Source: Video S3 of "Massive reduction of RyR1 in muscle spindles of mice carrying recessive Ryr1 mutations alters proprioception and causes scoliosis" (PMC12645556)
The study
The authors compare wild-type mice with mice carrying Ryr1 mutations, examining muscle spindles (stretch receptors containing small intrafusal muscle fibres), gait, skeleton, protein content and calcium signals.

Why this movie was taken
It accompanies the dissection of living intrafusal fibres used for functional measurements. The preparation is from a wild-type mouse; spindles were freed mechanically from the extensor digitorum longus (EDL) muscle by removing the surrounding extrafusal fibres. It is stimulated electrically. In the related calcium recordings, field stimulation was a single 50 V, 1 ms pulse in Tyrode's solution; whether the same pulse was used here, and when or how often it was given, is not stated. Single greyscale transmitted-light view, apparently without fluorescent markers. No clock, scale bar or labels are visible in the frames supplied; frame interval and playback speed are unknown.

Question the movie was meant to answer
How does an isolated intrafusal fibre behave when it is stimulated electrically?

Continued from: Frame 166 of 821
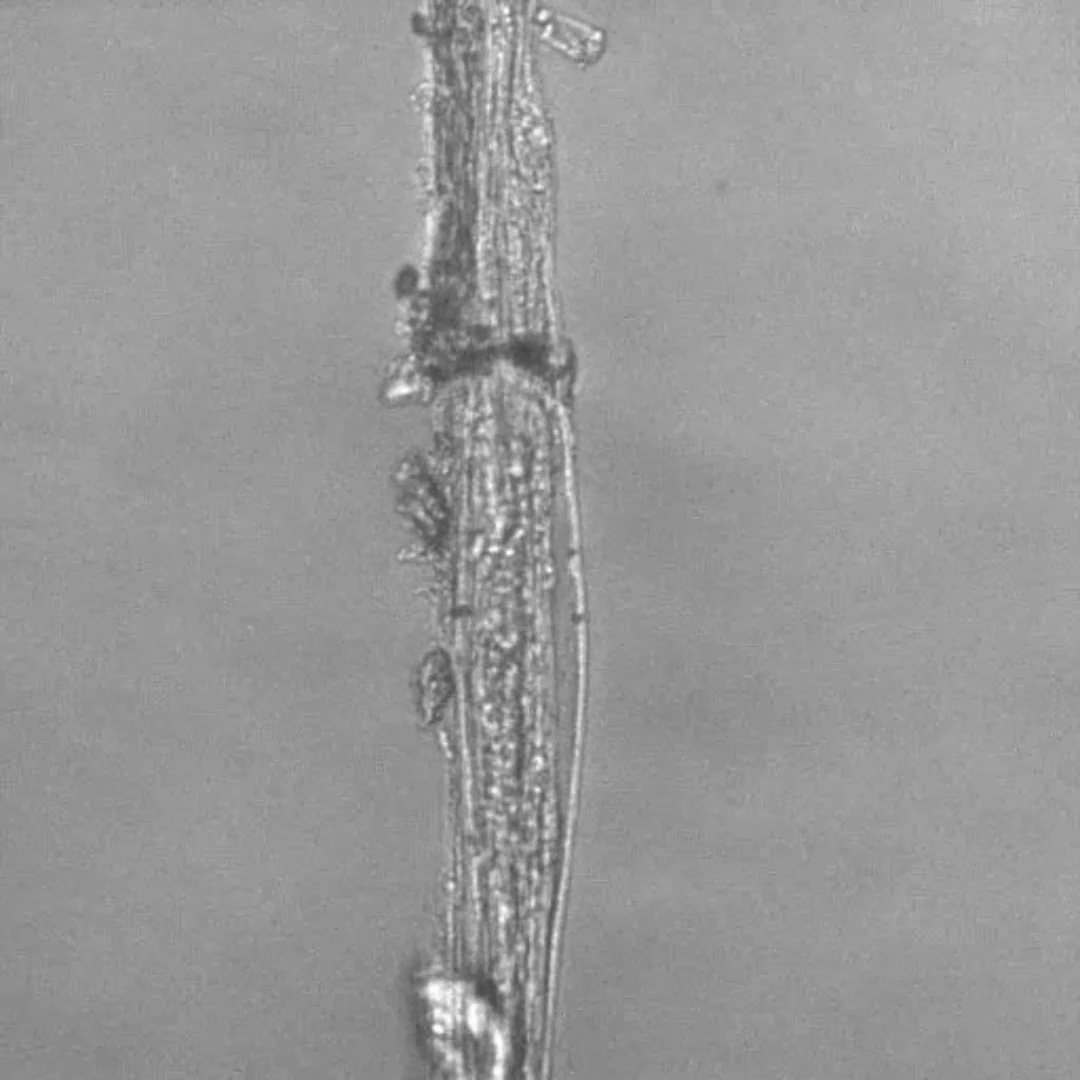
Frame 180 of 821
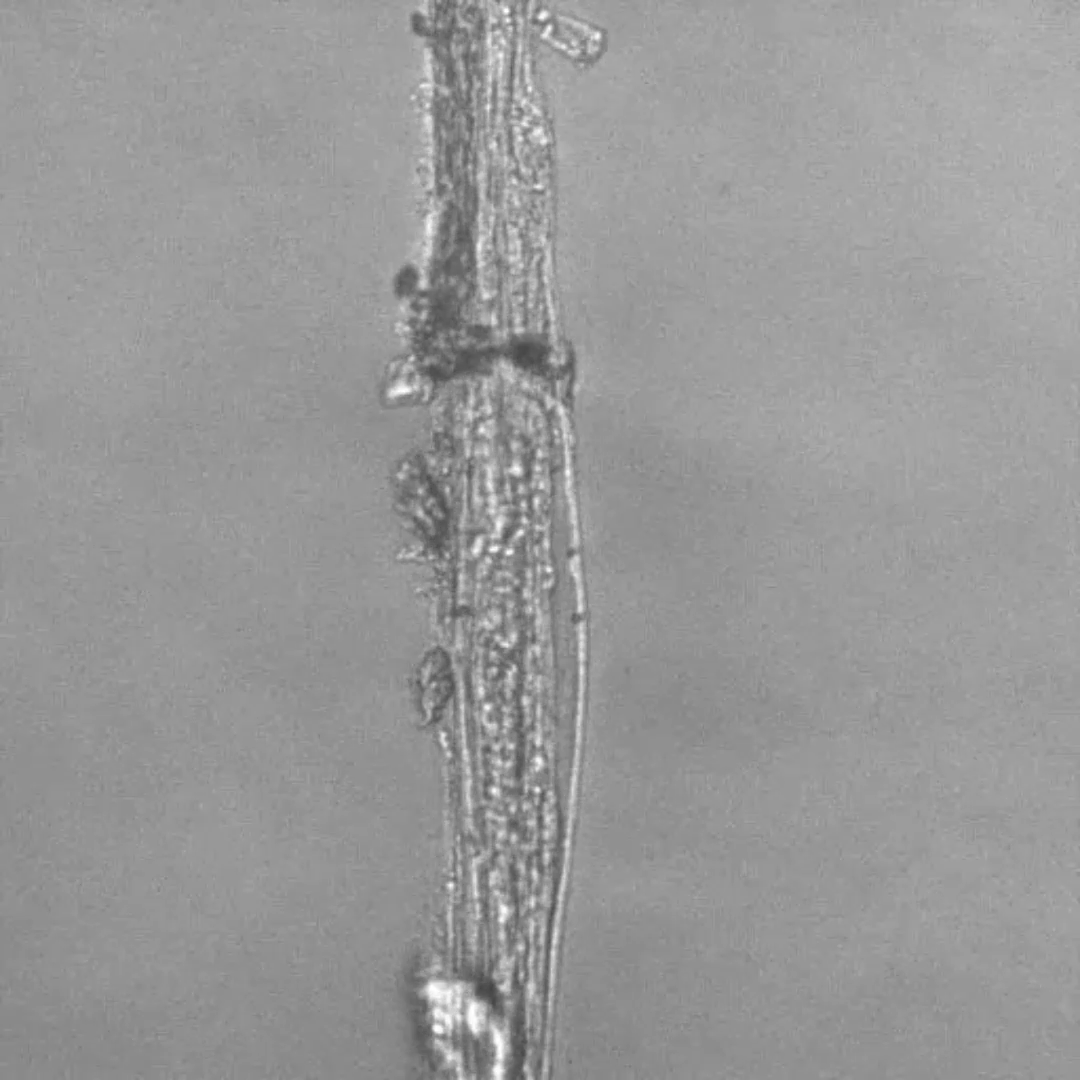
The intrafusal fibres are at rest between frame 166 and frame 180. The fibre that contracts in the earlier passes shows no lengthwise slide against the transverse band, and the flank remnants and the presumed capsule keep their places.

This stretch replays the quiet opening of the recording, before the contraction, so it adds no new test of the fibres. It does show that they are still when nothing drives them: the later slide starts from a flat baseline and not from spontaneous twitching. Weak force without shortening, or a small calcium release, would not be seen in transmitted light.

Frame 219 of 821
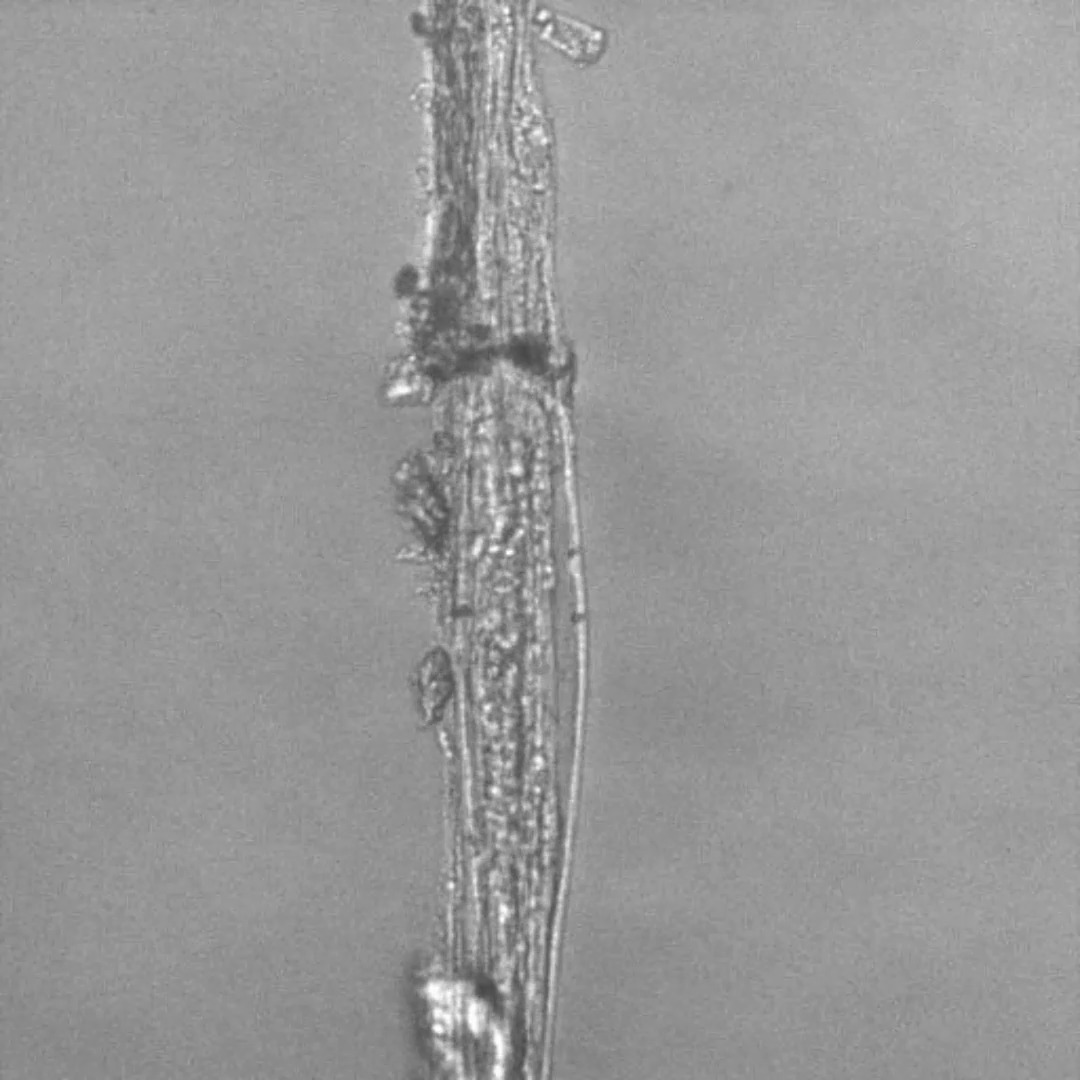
The fibre nearest the presumed capsule contracts and relaxes once between frame 180 and frame 219, in another pass of the same recording. It starts to slide away from the transverse band at about frame 183, is fully displaced at frames 185 to 189, has recovered more than half by frame 193 and is at rest shortly after frame 197. The band and the visible lower end stay put lengthwise, so the fibre shortens over part of its length and lengthens over another part inside a bundle whose ends barely move.

That is close to what a spindle does in the animal, where contraction of a polar region stretches the neighbouring sensory region without shortening the whole receptor. Whether the stretch drawn out here carries a sensory ending cannot be told without a marker. Shortening appears only in this one stretch, so the movie does not show that every fibre in the bundle responded.

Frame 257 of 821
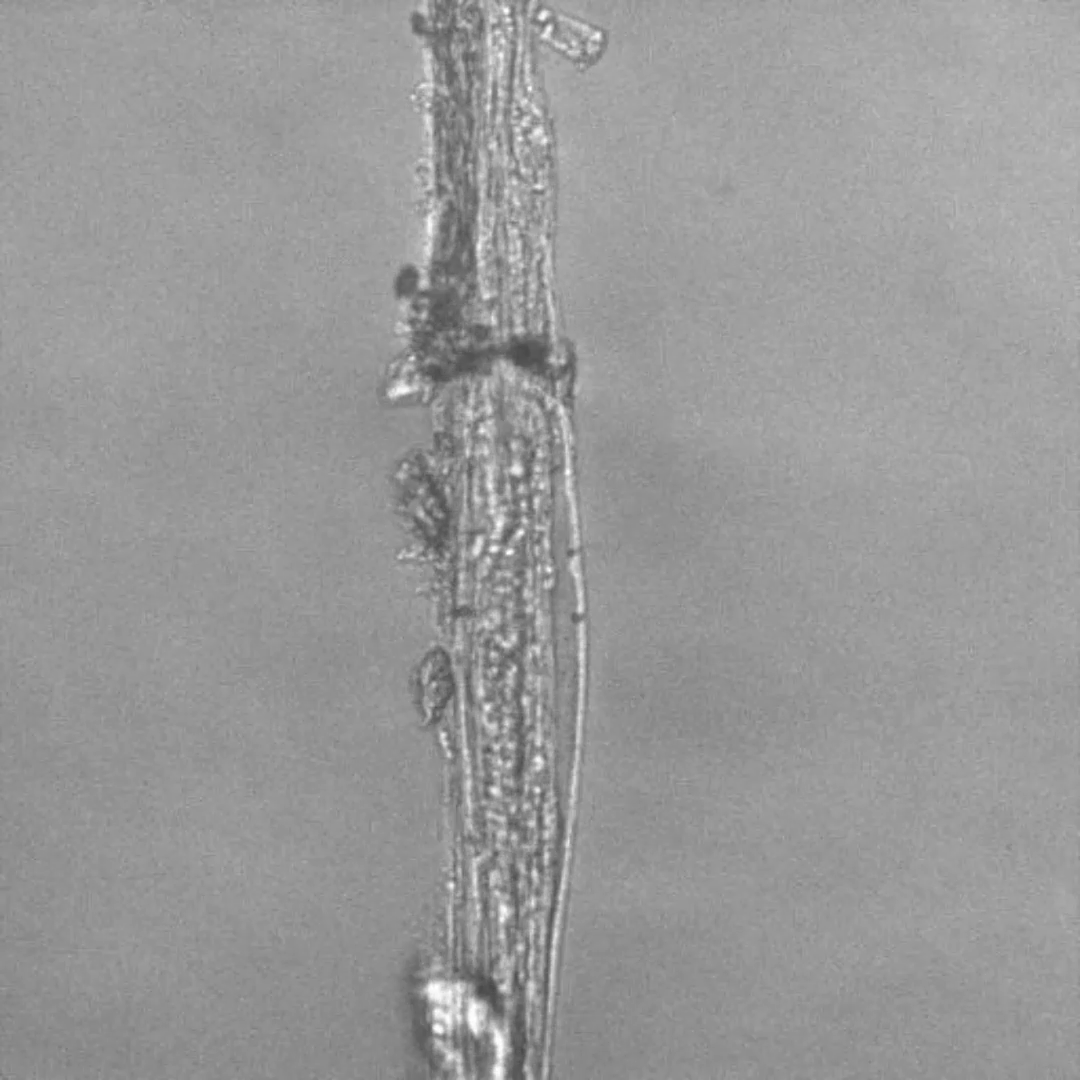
The fibre lies at rest from frame 219 until about frame 237, then contracts once more and relaxes before frame 257. Its grains begin to slide at about frame 239, are fully displaced away from the transverse band at frames 241 to 243, still hold nearly two thirds of that slide at frame 245 and are back shortly after frame 253. The excursion is the same as in the earlier passes, as expected from a recording that restarted near frame 220, so the constancy is no evidence against fatigue.

After the return, the resting geometry is again exactly recovered. Within the one recorded event this fits a fibre that takes its calcium back up and relaxes fully, with no sign of the lingering shortening that damaged, calcium-leaking membrane might cause.

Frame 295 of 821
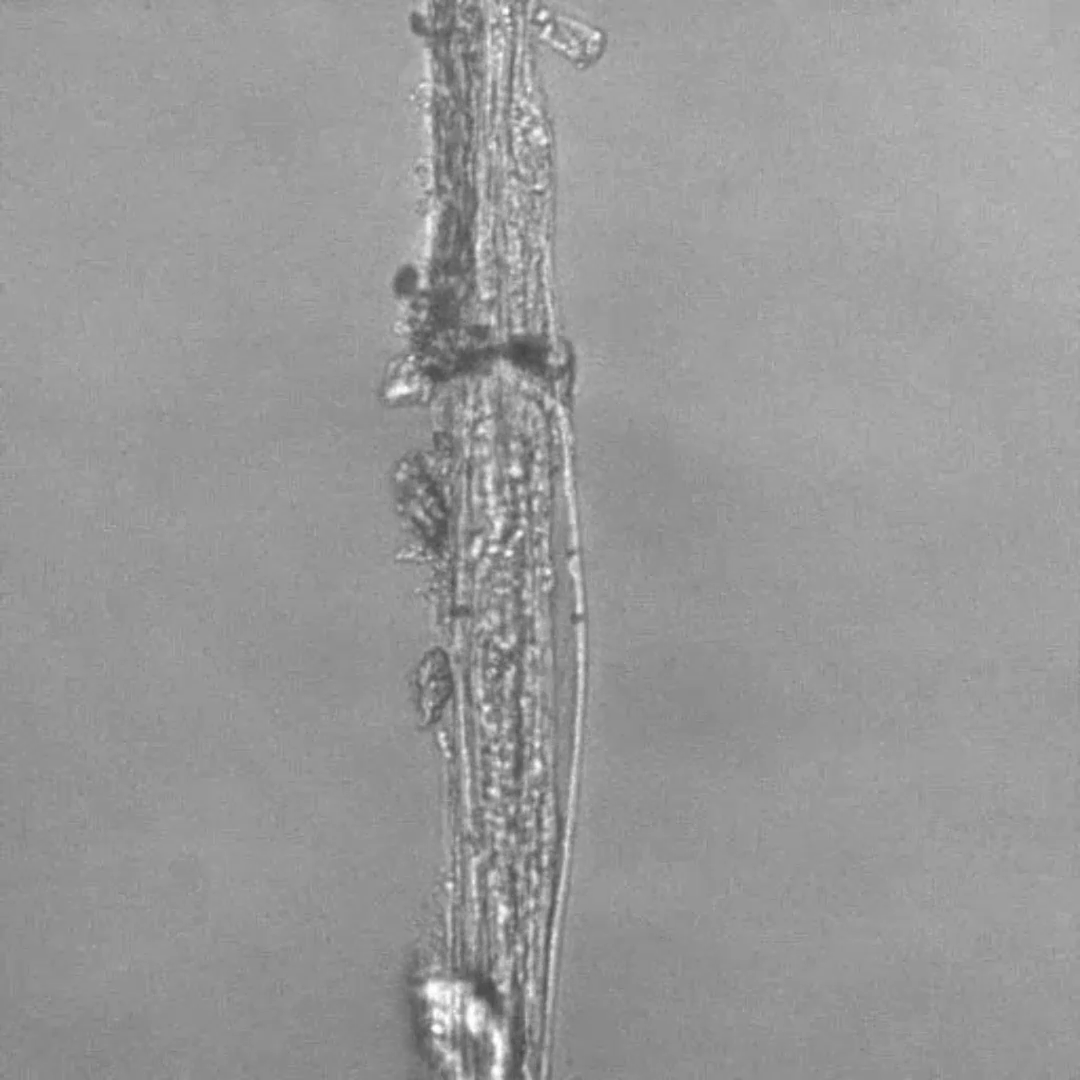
The fibre nearest the presumed capsule rests through most of this interval and is strongly contracted at frame 295. Up to about frame 291 its grains hold their places; at frame 293 they have slid about a quarter of the way from the transverse band, and at frame 295 they are almost fully displaced. Most of the rise thus occurs between two frames, while relaxation in the earlier passes takes about ten.

This asymmetry is typical of twitching skeletal muscle, in which RyR1 opens quickly and calcium reuptake and cross-bridge detachment follow more slowly, although here only the movement is seen. The granular stretch between the band and the lower flank remnant is being pulled longer as the far side shortens, which would stretch any sensory ending lying there. The recording restarted near frame 275, so this is the same onset seen again.

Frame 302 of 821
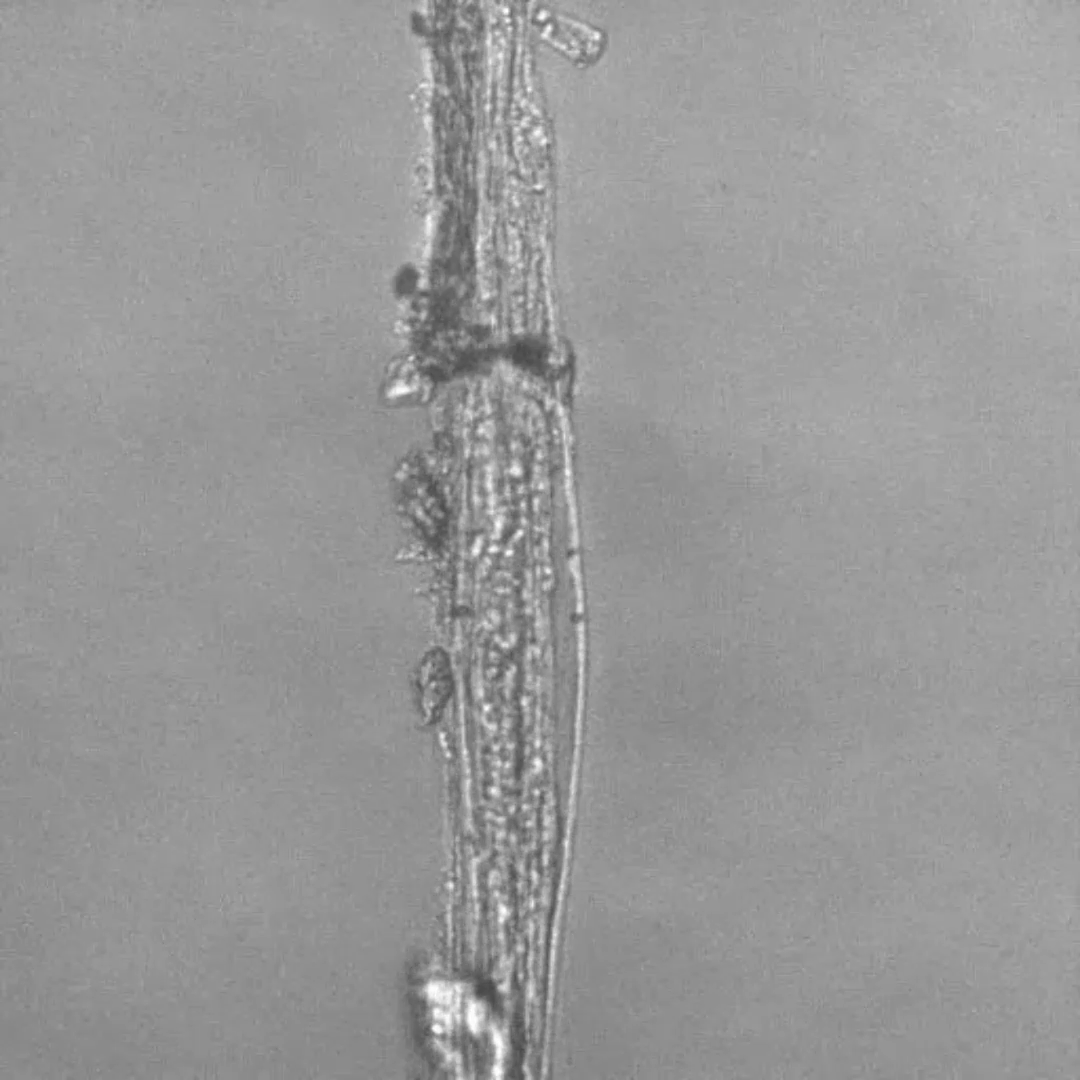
The fibre holds its contraction briefly and is relaxing by frame 302. Its grains stay fully displaced away from the transverse band through frame 299, then start to return, keeping nearly two thirds of the slide at frame 301. The changed texture of the granular core here is therefore movement within the bundle, not a change of focus: grains along one flank are displaced lengthwise while the band and the far flank hold still.

The short plateau before the fall fits a single twitch, with the myofilaments active for only a few frames before calcium is presumably taken back up. Had the fibre been driven by a long train of pulses, a longer held shortening might be expected. The stimulus is not shown, so this remains an inference, and this pass is still the one recorded event.

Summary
A muscle spindle senses stretch through sensory endings on the equators of its intrafusal fibres. In the animal, gamma motor axons make the striated poles contract, pulling on the equator and keeping those endings sensitive. Here electrical stimulation replaces the motor axon: depolarisation should move Cav1.1, open RyR1 and release calcium onto the myofilaments.

The movie shows one small, brief contraction. After a still opening, a fibre on the flank nearest the presumed capsule slides lengthwise away from the transverse band from about frame 19, reaches full excursion at frames 21 to 25 and is back at rest soon after frame 33. The slide is about 3% of the bundle's width. Grains at the bundle's centre move about a quarter as far; the far flank and the visible lower end hardly move lengthwise, and the whole bundle is nudged slightly sideways. The file then replays this recording of about 55 frames, fifteen passes in all over 821 frames, matching down to the image grain. The contraction reappears near frames 77, 131, 185, 241 and 295 and onward to the end, but it is one event.

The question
The isolated wild-type fibre answers with a twitch-like, local contraction and relaxes completely: a rise within two to four frames, a short plateau and a return over about ten, with no residual shortening. Shortening was probably confined to a stretch just past the lower flank remnant, which drew out the stretch nearer the band.

The movie does not report the stimulus, calcium, force or the frame interval, so electrical excitation acting through RyR1 is the likely cause and not something seen. Because the passes are replays, they say nothing about reproducibility or fatigue. The paper's other two movies show mice on a beam, so there is no filmed mutant or unstimulated spindle for comparison.

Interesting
1. One fibre slides much farther than its neighbours. It may be a chain or bag2 fibre: in mammals chain fibres are fast twitch, bag1 fibres resemble slow tonic muscle and bag2 fibres are intermediate (PMC12486335). Confidence is low, because the frame interval is unknown. Staining the same fibre for myosin isoforms after timed filming would test it.

2. The granular stretch between the band and the lower flank remnant lengthens while the far side shortens. If its rows of grains are equatorial nuclei, this would be the stretch on a sensory ending that fusimotor drive produces in the animal. Confidence is low to moderate. DNA and sensory-ending markers, or recording from the afferent, would decide.

3. The thin line bowing beside the bundle does not slide with the contracting fibre; it only shifts sideways with the whole bundle. That fits a capsule separated by fluid, and argues against it being a contracting fibre, but a slack nerve branch would behave the same way. GLUT1 and neurofilament staining would separate these. If it is a nerve branch, the pulse might act through surviving motor terminals, which blocking acetylcholine receptors would reveal.

